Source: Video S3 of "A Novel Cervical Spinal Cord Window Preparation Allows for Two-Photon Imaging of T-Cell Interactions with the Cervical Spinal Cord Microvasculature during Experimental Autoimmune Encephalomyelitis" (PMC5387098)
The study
The authors develop a surgical window over the neck (cervical) spinal cord of living, anaesthetised mice. They use two-photon microscopy to film T cells in its small vessels during experimental autoimmune encephalomyelitis (EAE), a mouse model of multiple sclerosis.

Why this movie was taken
It is an example of how transferred T cells behave in an inflamed vessel. The C57BL/6 mouse was at day 17 after immunization, with hind leg weakness (score 1). In vitro activated, myelin-specific (2D2) CD4+ T cells expressing GFP (green) were infused through a carotid catheter. Texas Red-dextran (70 kDa, red/orange) marks the blood plasma in a post-capillary venule. The field is 150 × 150 µm at 59–76 µm depth, from 11 z-planes 1.7 µm apart. The printed clock runs from 0 to 20 min, with frames about 20 s apart. Scale bar 20 µm. Blood flow direction is not marked in the frames shown.

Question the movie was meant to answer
What do the T cells do in the venule over time, and how does any change in their position relate to the direction of blood flow?

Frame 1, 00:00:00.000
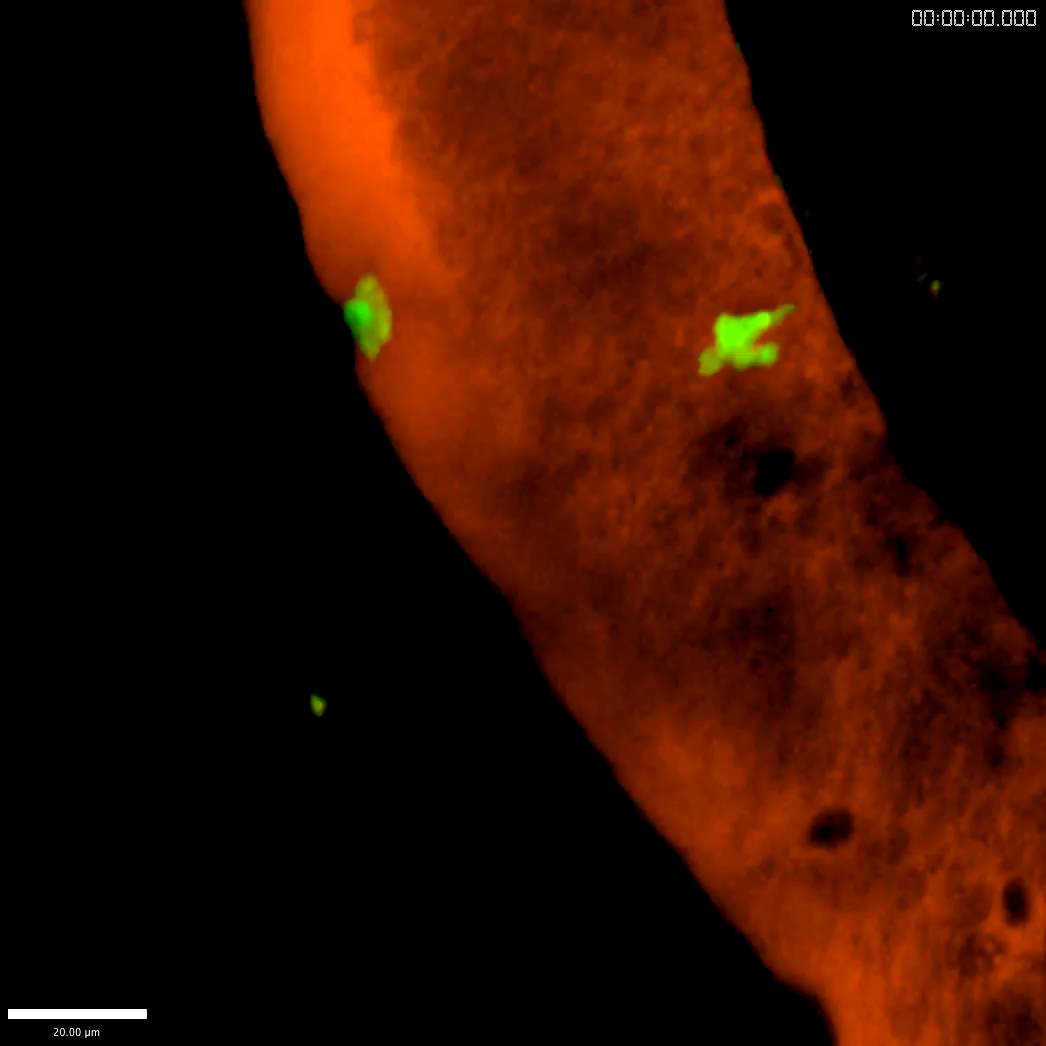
The system is a post-capillary venule of the cervical spinal cord, roughly 60 µm across, the vessel segment where T cells usually leave blood for the central nervous system. Its endothelium forms the blood–brain barrier, and in EAE it upregulates adhesion molecules. From other work, T cells are captured and then arrest when α4-integrins and LFA-1 bind endothelial VCAM-1 and ICAM-1. They can then polarize and crawl, in some CNS vessels against flow, before crossing the wall. The movie tests whether these 2D2 cells hold on, crawl or cross, and which way they go relative to flow.

Two GFP+ T cells already appear attached, since a free-flowing cell would be swept away too fast to be imaged as a compact body through the z-stack. One lies flattened along the vessel margin. The other, over the venule's face, has several protrusions and spans about 13 µm, suggesting active spreading on endothelium. Texas Red-dextran stays within the lumen with no obvious leakage, though its mottling probably reflects red cells that exclude it. Rounded, dye-free gaps about 6 µm wide are probably unlabelled host leukocytes on the wall. One frame cannot show crawling, or the direction of flow.

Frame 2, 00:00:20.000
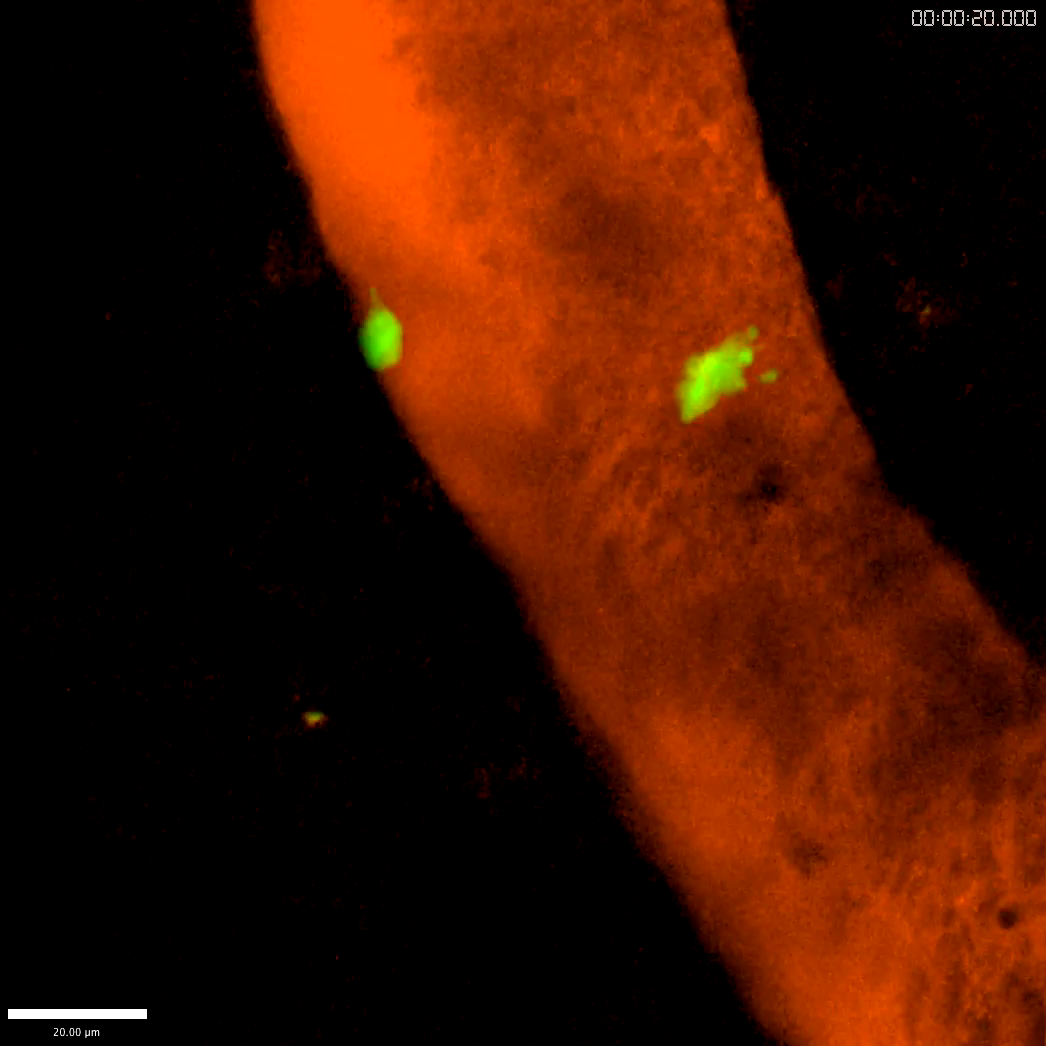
Both T cells hold their attachment while reshaping, as expected of living cells remodelling actin and integrin contacts rather than being carried by flow. The cell over the venule's face has gone from several protrusions to one elongated body about 15 µm long. Its old processes have shortened, and a speck of GFP beside it is probably a thin process only partly captured. Dye-free gaps and extravascular specks shift the same way by roughly 2–3 µm, so much of the apparent movement is tissue motion. This cell shifts some 4 µm beyond that, which could be the start of crawling or just redistribution of cytoplasm.

The margin cell mostly moves with the tissue. It has compacted into an oval with a fine filament along the wall, perhaps a tether or retraction fibre. Neither cell has visibly crossed. Some dye-free gaps persist but look smaller and fainter, supporting wall-attached leukocytes seen at a slightly changed depth. Direction relative to flow remains unresolved.

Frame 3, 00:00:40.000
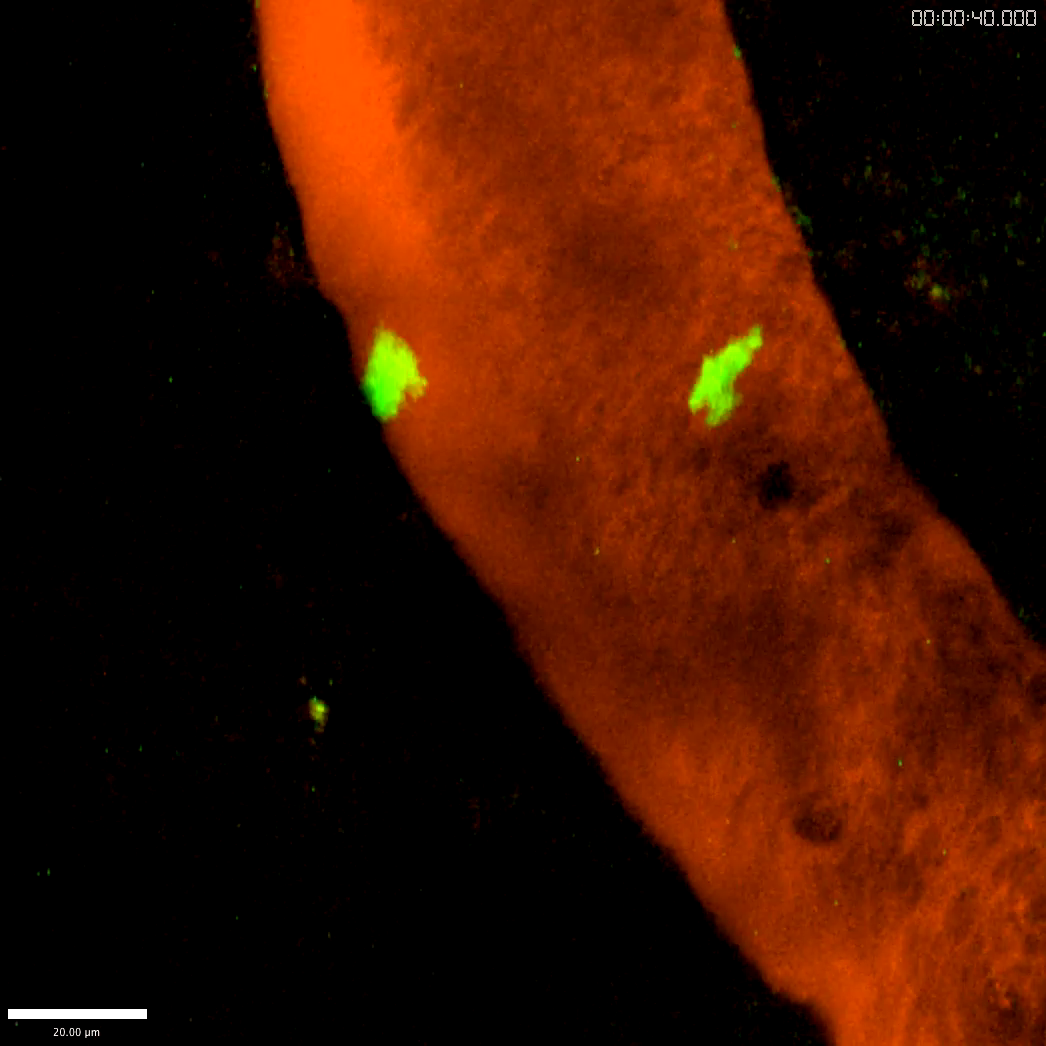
The margin T cell has probably begun to crawl. Its leading edge advanced about 7 µm along the wall, toward the stretch of venule holding the dye-free gaps, and its rear followed by about 3 µm. The filament at the rear has shortened to a faint tip, which fits a retraction fibre being pulled in. Nearby landmarks shifted 1–3 µm roughly the opposite way, so tissue motion cannot easily explain this advance. The cell also spread to about 9 × 14 µm, with a ragged edge over the lumen face, probably actin-driven protrusion on new integrin contacts. GFP background rises too, so the enlargement may be exaggerated.

The cell on the venule's face reshapes without advancing: it forks at one end, keeps a narrow arm at the other, and moves only with the tissue, so its earlier 4 µm shift now looks more like redistribution than migration. The larger, clearer dye-free gaps still fit wall-attached leukocytes. No crossing is visible, and flow direction remains unknown.

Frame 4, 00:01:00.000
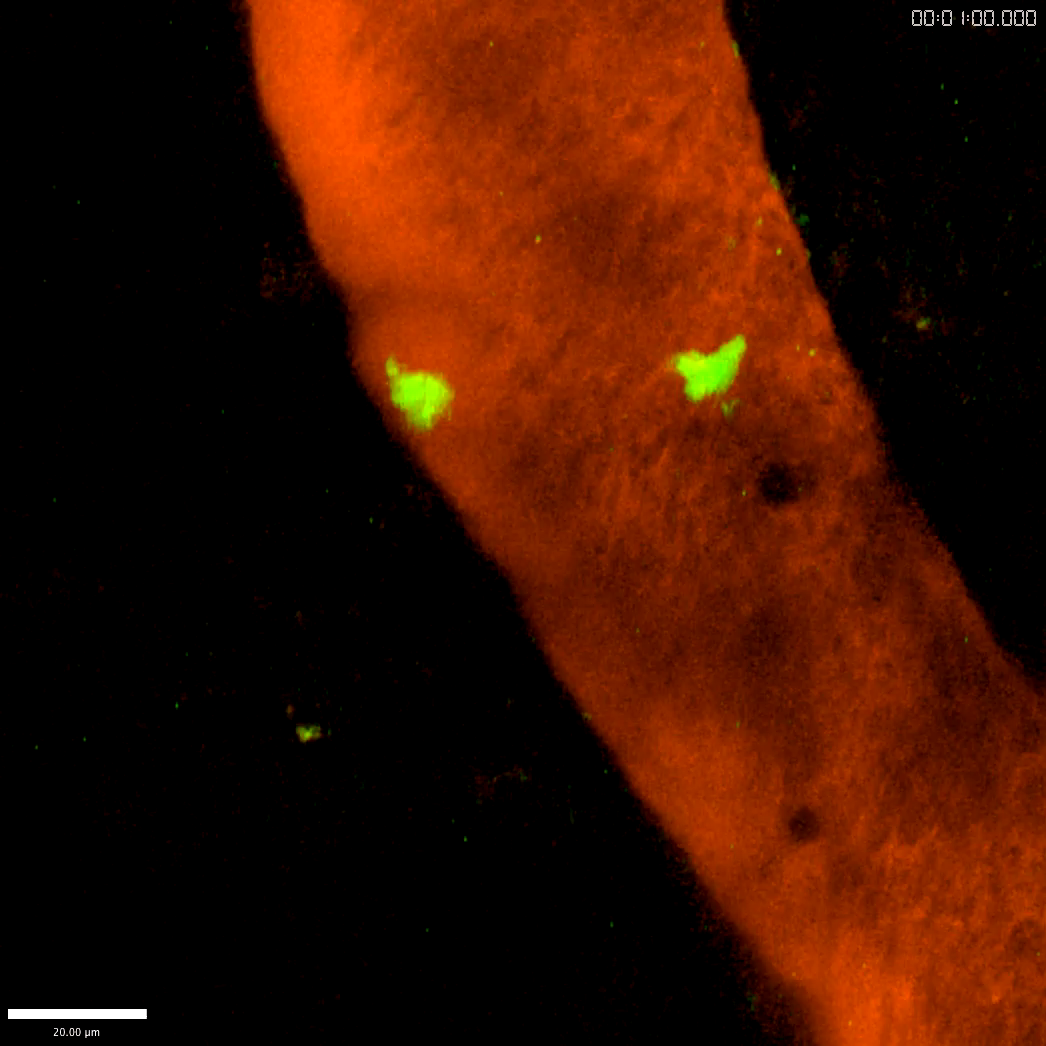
The margin T cell is now crawling off the wall margin and onto the venule's face, with clearer front–rear polarity. Its body has moved about 5 µm obliquely, partly across the venule and partly further toward the stretch holding the dye-free gaps, trailing a narrow rear process that is probably a uropod, the tail that detaches last. A rounded front with a tail fits cycles of actin-driven protrusion and myosin-driven retraction. The cell no longer touches the margin in projection, lying some 4 µm inside it and wholly over the Texas Red-filled lumen, so it is moving away from the vessel edge and shows no sign of crossing. Tissue landmarks shift unevenly by 0.5–5 µm, so the speed and exact heading are uncertain, but none makes the same move.

The T cell over the venule's face is probing rather than travelling. It keeps one narrow arm, withdraws its forked end leaving a faint GFP+ remnant, and extends a new protrusion sideways. Its centre shifts only about 2 µm, within tissue motion. Two dye-free gaps stay put, supporting adherent leukocytes. The flow direction remains unknown, so upstream or downstream cannot yet be assigned.

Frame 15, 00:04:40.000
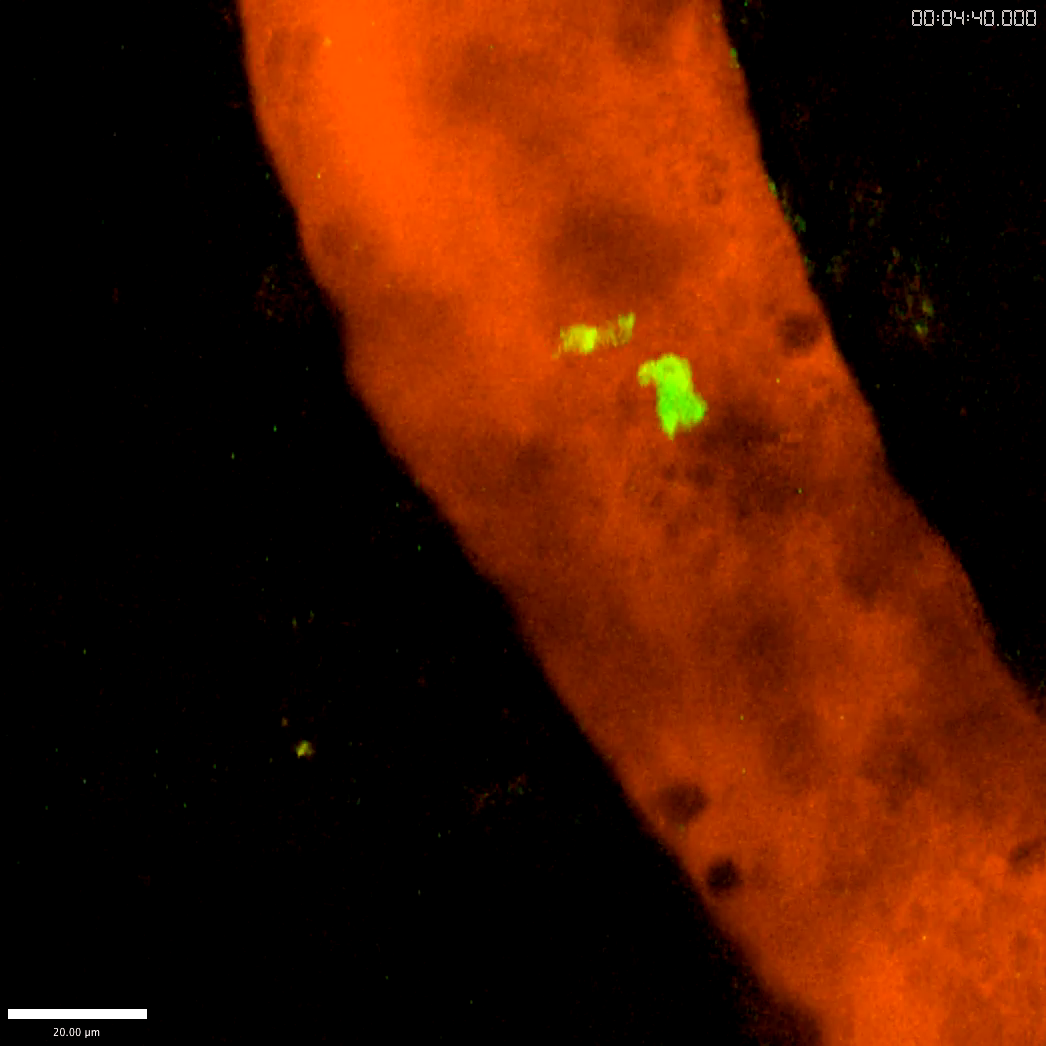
The former margin cell crosses the venule in a zigzag, and the two T cells come close together on the way. It crawled about 20 µm obliquely over the face by 02:40, roughly 12 µm/min. Meanwhile the other T cell shifted about 12 µm sideways toward it, so that only about 4 µm separated their edges around 03:00. Neither clearly touched. The former margin cell then backed up some 10 µm lengthwise before crossing again, while the other cell returned most of its sideways shift. If identity held, the crossing cell ends about 28 µm from where it was at 01:00 after allowing for tissue shift, almost perpendicular to the vessel axis. A path across the shear, with a backward leg, suggests the cell pulls itself over endothelium by actin and integrin turnover rather than being pushed by flow. Its body is now thin and dimmer, so it may be stretching or leaving the imaged depth.

The other T cell keeps folding and extending lobes but has netted only about 5 µm. The centres of the two cells are about 15 µm apart. Some dye-free gaps have vanished and others appeared, so host leukocytes probably move or detach too. No dye leak or crossing is evident, though overlap with the lumen in projection cannot exclude crossing.

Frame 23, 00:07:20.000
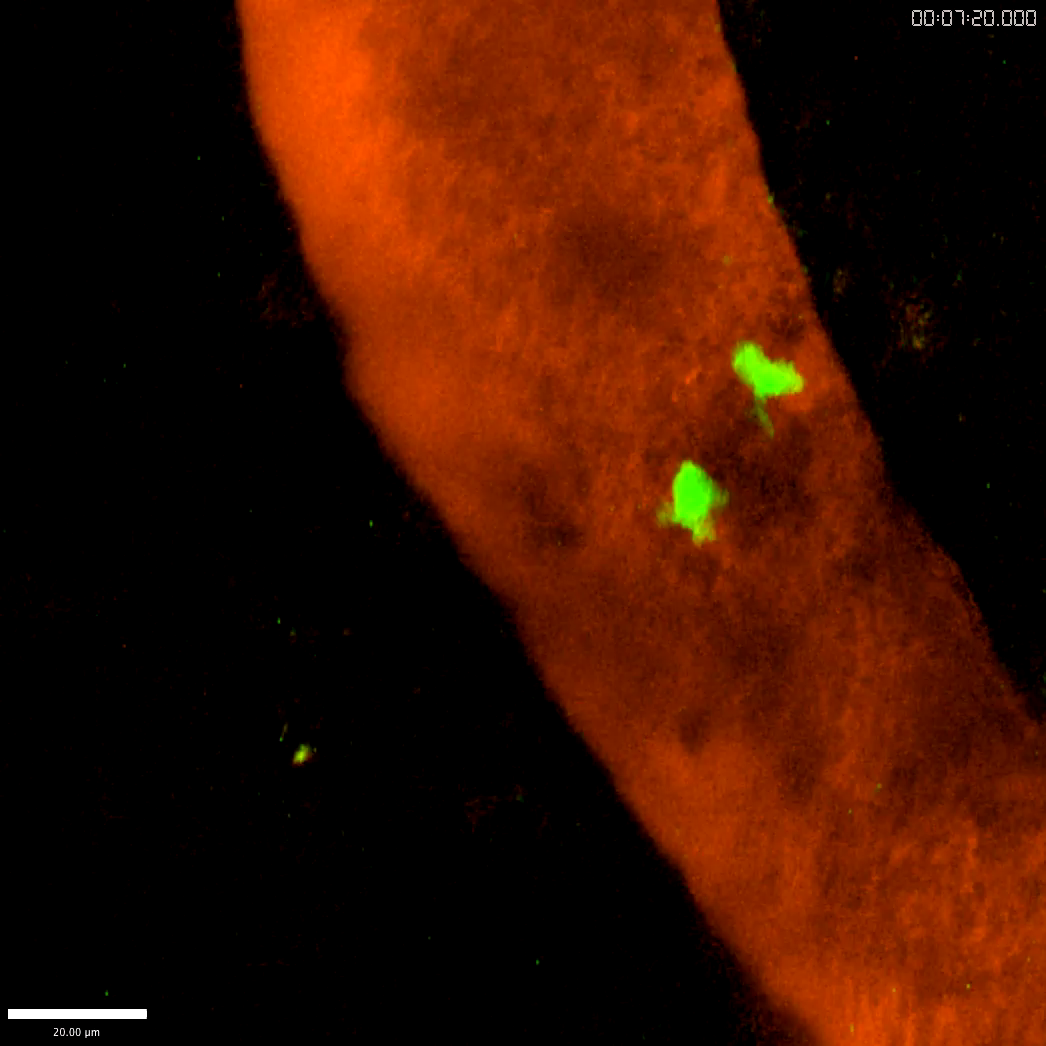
Both T cells are now crawling, and they meet at least twice on the way. They overlapped or touched in projection at 05:00–05:20, were separate again by 06:00, and touched again around 06:40 before parting to about 21 µm between centres. Each contact lasted under a minute. The cell that had only probed started to travel between about 05:20 and 06:00, just after the first overlap, and ends about 16 µm further along the venule, mostly parallel to the axis. Whether the encounter set it moving or merely coincided cannot be told.

The former margin cell covers about 27 µm (10 µm/min) obliquely toward the wall opposite its starting margin, most of it after 06:20. It is compact and bright again with a thin trailing process, so its earlier dimness probably reflected stretching or a brief change of depth, not loss from the vessel. The dim cell lies on the same side of its partner before and after the first overlap, which makes an identity swap unlikely.

Their divergent paths and changing shapes favour integrin- and actin-driven crawling over passive drift. Both advanced lengthwise in the same direction, perhaps guided by shear, but whether upstream or downstream remains unknown. The gaps seen near the margin at 04:40 have gone from there, probably because leukocytes moved or detached. No crossing is evident.

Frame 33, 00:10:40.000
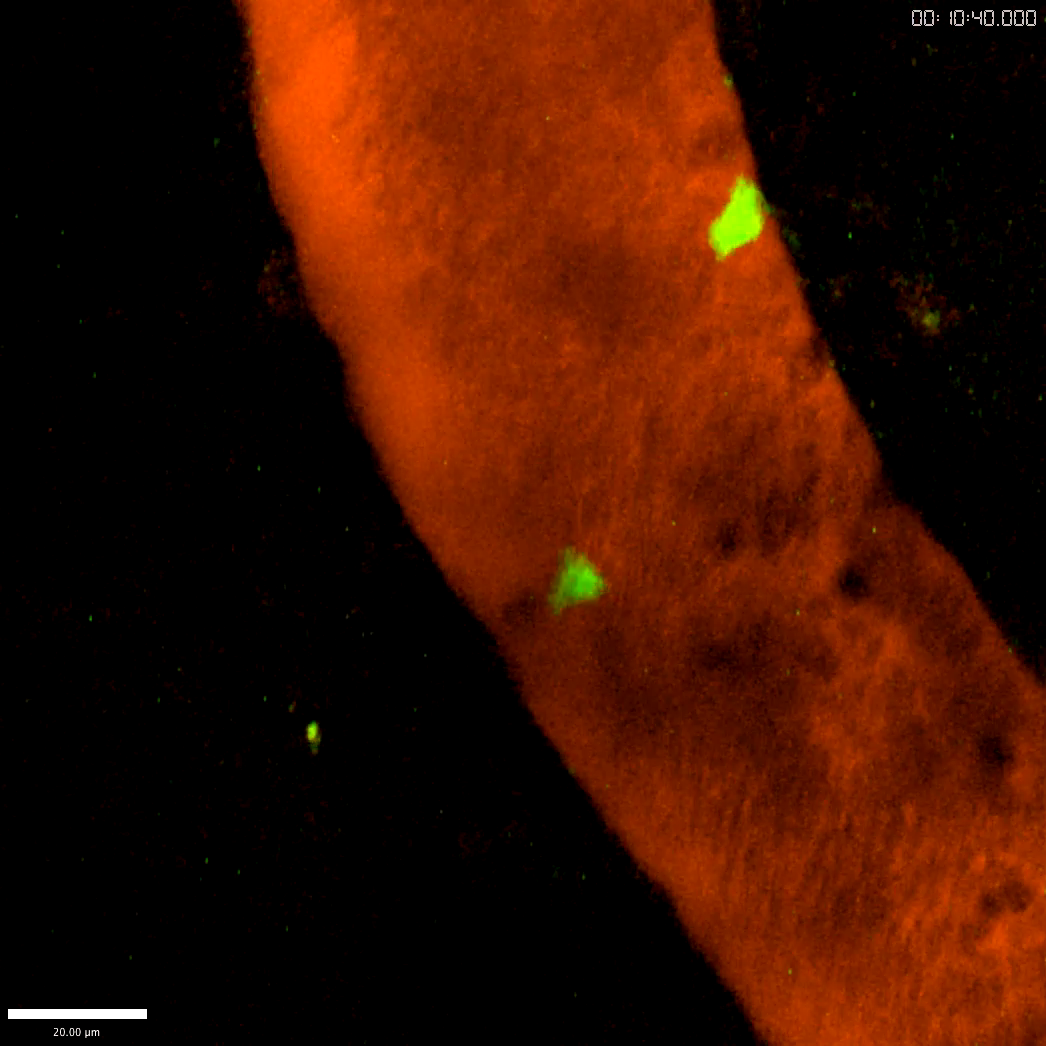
The former margin cell reached the wall opposite its starting margin and then reversed lengthwise. Assuming identities held, it continued onto that wall by about 08:00, then turned and crawled close along it about 27 µm by 10:40, roughly 10 µm/min, opposite to its lengthwise drift up to 07:20. A trailing process behind the body marks the new rear. If flow held one direction, this cell alone has moved both with and against it, which argues against shear as a simple guide.

The other T cell turned and crossed about 20 µm almost perpendicular to the axis, mostly before 09:40, then slowed while changing shape. The cells end about 57 µm apart. Each probably steers by its own polarity and local adhesive or chemokine cues.

The crossing cell dims, probably as it follows the curved wall toward the edge of the imaged depth. Neither cell visibly leaves the lumen.

Several dye-free gaps further along the venule hold their place from 09:40 onward, consistent with newly arrested, unlabelled leukocytes. Flow direction remains unknown.

